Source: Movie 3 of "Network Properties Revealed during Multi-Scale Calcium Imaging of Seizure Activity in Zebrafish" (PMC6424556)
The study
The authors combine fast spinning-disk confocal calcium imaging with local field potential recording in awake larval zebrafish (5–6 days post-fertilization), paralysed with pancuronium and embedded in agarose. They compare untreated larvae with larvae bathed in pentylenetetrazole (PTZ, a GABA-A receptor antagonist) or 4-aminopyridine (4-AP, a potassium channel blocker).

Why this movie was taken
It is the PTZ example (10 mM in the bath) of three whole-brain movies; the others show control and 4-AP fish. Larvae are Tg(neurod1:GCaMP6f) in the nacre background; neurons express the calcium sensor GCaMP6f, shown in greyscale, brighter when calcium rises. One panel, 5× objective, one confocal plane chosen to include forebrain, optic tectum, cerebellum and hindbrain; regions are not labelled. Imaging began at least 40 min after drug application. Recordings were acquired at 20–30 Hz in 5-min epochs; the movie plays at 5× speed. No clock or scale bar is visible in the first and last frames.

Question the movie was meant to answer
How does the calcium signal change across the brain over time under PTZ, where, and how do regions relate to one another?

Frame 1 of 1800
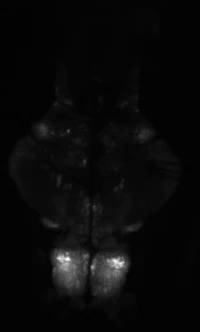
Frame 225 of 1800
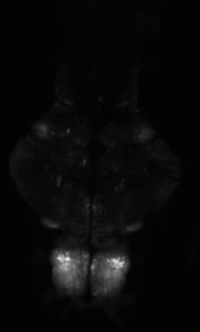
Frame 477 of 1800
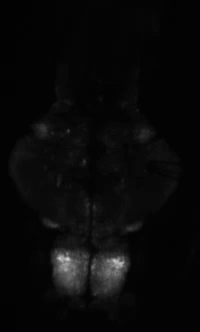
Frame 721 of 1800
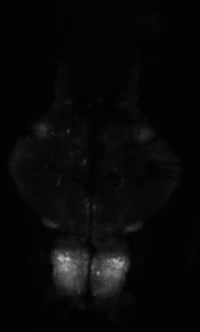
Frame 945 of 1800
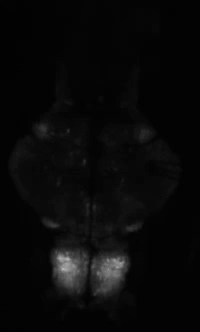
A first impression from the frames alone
Tonically bright cells fade together before the first discharge and re-emerge together afterwards in similar positions. Seen: foci and cluster cores distinct in the first frames lose contrast over the interictal period. Midbrain foci are clearly weaker by about frame 257, and the telencephalic cores are blurred by about 820-973. After about frame 1169 the same positions return sharper and often brighter, and they stay so to the end. The notes stress the post-discharge persistence but not this earlier coordinated loss, so the late state may be partly a return to a state already present at the start. Inference: a dispersed set of neurons may carry raised calcium left by an earlier, unseen discharge, decay over minutes, and be reloaded by each new one, which would act as a trace of recent seizures. The main rival is slow focal drift followed by a return, since fine foci everywhere change together.

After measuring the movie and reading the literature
Scattered bright spots dim, then re-brighten after seizure
In one drug-treated zebrafish larva, 37 of 50 bright spots in the brain slowly lost contrast during about two and a half minutes of quiet, and 34 of those 37 brightened again at the same places during and after a brain-wide calcium discharge.

Two limits come first. The decisive test against focal movement, a calcium-insensitive marker or z-stack, cannot be run here; and the claim that each discharge reloads the foci was tested and came out against. Everything below is one fish, one quiet interval and one large discharge.

The first reader saw bright points fade before the first discharge and return afterwards. The pixels bear this out. Of 50 foci chosen on the first frames, 37 lost more than a tenth of their contrast, to a median of 0.63 overall; 34 of the 37 then regained more than a tenth, against 3 of 13 that had not faded. Choosing foci just before the discharge gives the same answer: 21 of 33 faded, 20 of those 21 regained. In the control movie 9 of 38 faders regained, in the 4-AP movie 9 of 24.

Focal drift fits poorly. The main bead halved and then more than recovered without changing width, the electrode shadow stayed sharp, registration moved by at most 0.15 pixel and lateral clusters held. But widths of the paired midbrain foci, which fade most, were too noisy to decide. Bleaching may add a little to the fade (control foci fell to 0.89).

That positions repeat is partly ordinary, since this line labels scattered neurons. Beyond that, sites that lost most regained most, clearly in the midbrain (partial r 0.63) and weakly in the telencephalon (0.30).

The proposed mechanism, calcium left by an unseen earlier discharge and reloaded by each new one, is only partly supported. The large discharge precedes recovery. The earlier discharge is untested. After the second, smaller discharge only 7 of 37 faders rose and 10 fell. Foci rise later than surrounding tissue and climb as it dims, and they do not clearly decay afterwards at the early rate. A delayed, long-lasting state after a large discharge, or slow firing that dwindles before one, would fit; these cannot be separated.

It did not repeat as a population pattern. In the 20x PTZ movie, spots did not fade beforehand; 81 of 274 were raised after the event, 32 at the end, with the median at baseline.

The source paper does not describe or plot this in Figures 1-5, and its 10-second sliding baseline would suppress it. The nearest paper opened, PMC9139036, describes reduced regional activity after seizures; lasting calcium plateaus are known in rat neurons (abstract only). What is left as new is the fading and return of fixed local foci: a modest, single-fish case.

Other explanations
1. Slow focal drift or tissue tilt with return (~15%). For: many fine foci change together; one plane; widths of the paired midbrain foci, the strongest faders, varied (5.6 to 3.7 to 6.0 px; midR1 3.4-5.1), as did midline-groove width (6-13 px), so these neither exclude nor show defocus. Against: the main bead kept 2.7-2.8 px while amplitude went 62 to 34 to 86; another focus 3.4-3.8 px; electrode-edge sharpness 0.25-0.29; lateral clusters steady; return starts with the discharge and overshoots. Decisive test (reference dye, z-stack) cannot be run here.
2. Photobleaching alone (<5%). Control foci fell to 0.89, so it may add to the fade. It cannot give the return.
3. Compression, display or picking bias (<5%). Steps occur at keyframes, but post-keyframe values still decline, and other pickings agree.
4. Fixed mosaic expression (near certain as a contributor to position). Figs 1B, 1F and Movies 4-6 show stable scattered bright cells. Does not explain change over time.
5. Slow firing that dwindles before a large discharge, with no memory of an earlier one (~30%, overlapping with the main reading). Not separable with one interval.

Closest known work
Nearest opened: PMC9139036 (opened at keywords): PTZ larvae, ten brain regions; ictal events followed by a postictal regime of smaller, shorter peaks. Same: slow states around seizures. Differs: regional and reduced activity; left as new here is the fading and re-brightening of fixed local foci.
PMC6424556 (source, opened): same movie; fast events only.
PMC8184515 (opened at keywords): same line and lab; interictal cascades; ictal epochs excluded and slow drift removed by the 10-s baseline.
PMC13550772 (opened at keywords): reduced responses and spontaneous activity after PTZ washout; opposite sign, up to an hour.
PMC6707163 (opened at keywords): single-cell preictal vs seizure, >90% of cells active; no slow decay between events in the passages read.
PMC4770289 (opened at keywords): mouse CA1, cellular calcium rises before a wave after kainate; opposite direction before the event.
PMC6005175 (abstract only, not opened): calcium plateau in rat hippocampal neurons after status epilepticus. Same kind, raised calcium outlasting seizures; injury-linked, no fade and return between discharges.

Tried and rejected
Drift by registration: <=0.15 px. Focus: isolated spots and electrode edge steady; paired-focus and groove widths noisy, so uninformative. Picking bias: rejected by picking foci on frames 900-970 and 1755-1800. Regain explained by start brightness alone: not fully; partial r 0.63 midbrain, weak 0.30 telencephalon. Reload by the second discharge: against. One decay law for both phases: against, short late window. Same effect in Movies 1, 2, 4, 5, 6: not found. Picking on end frames makes faders regain in Movies 1 and 2 too (14 of 20; 17 of 24), so regain in end-picked foci is partly selection; the start-picked and 900-970-picked counts are the fair ones. A brief darkening in the telencephalon at ~145-150 s was not pursued.

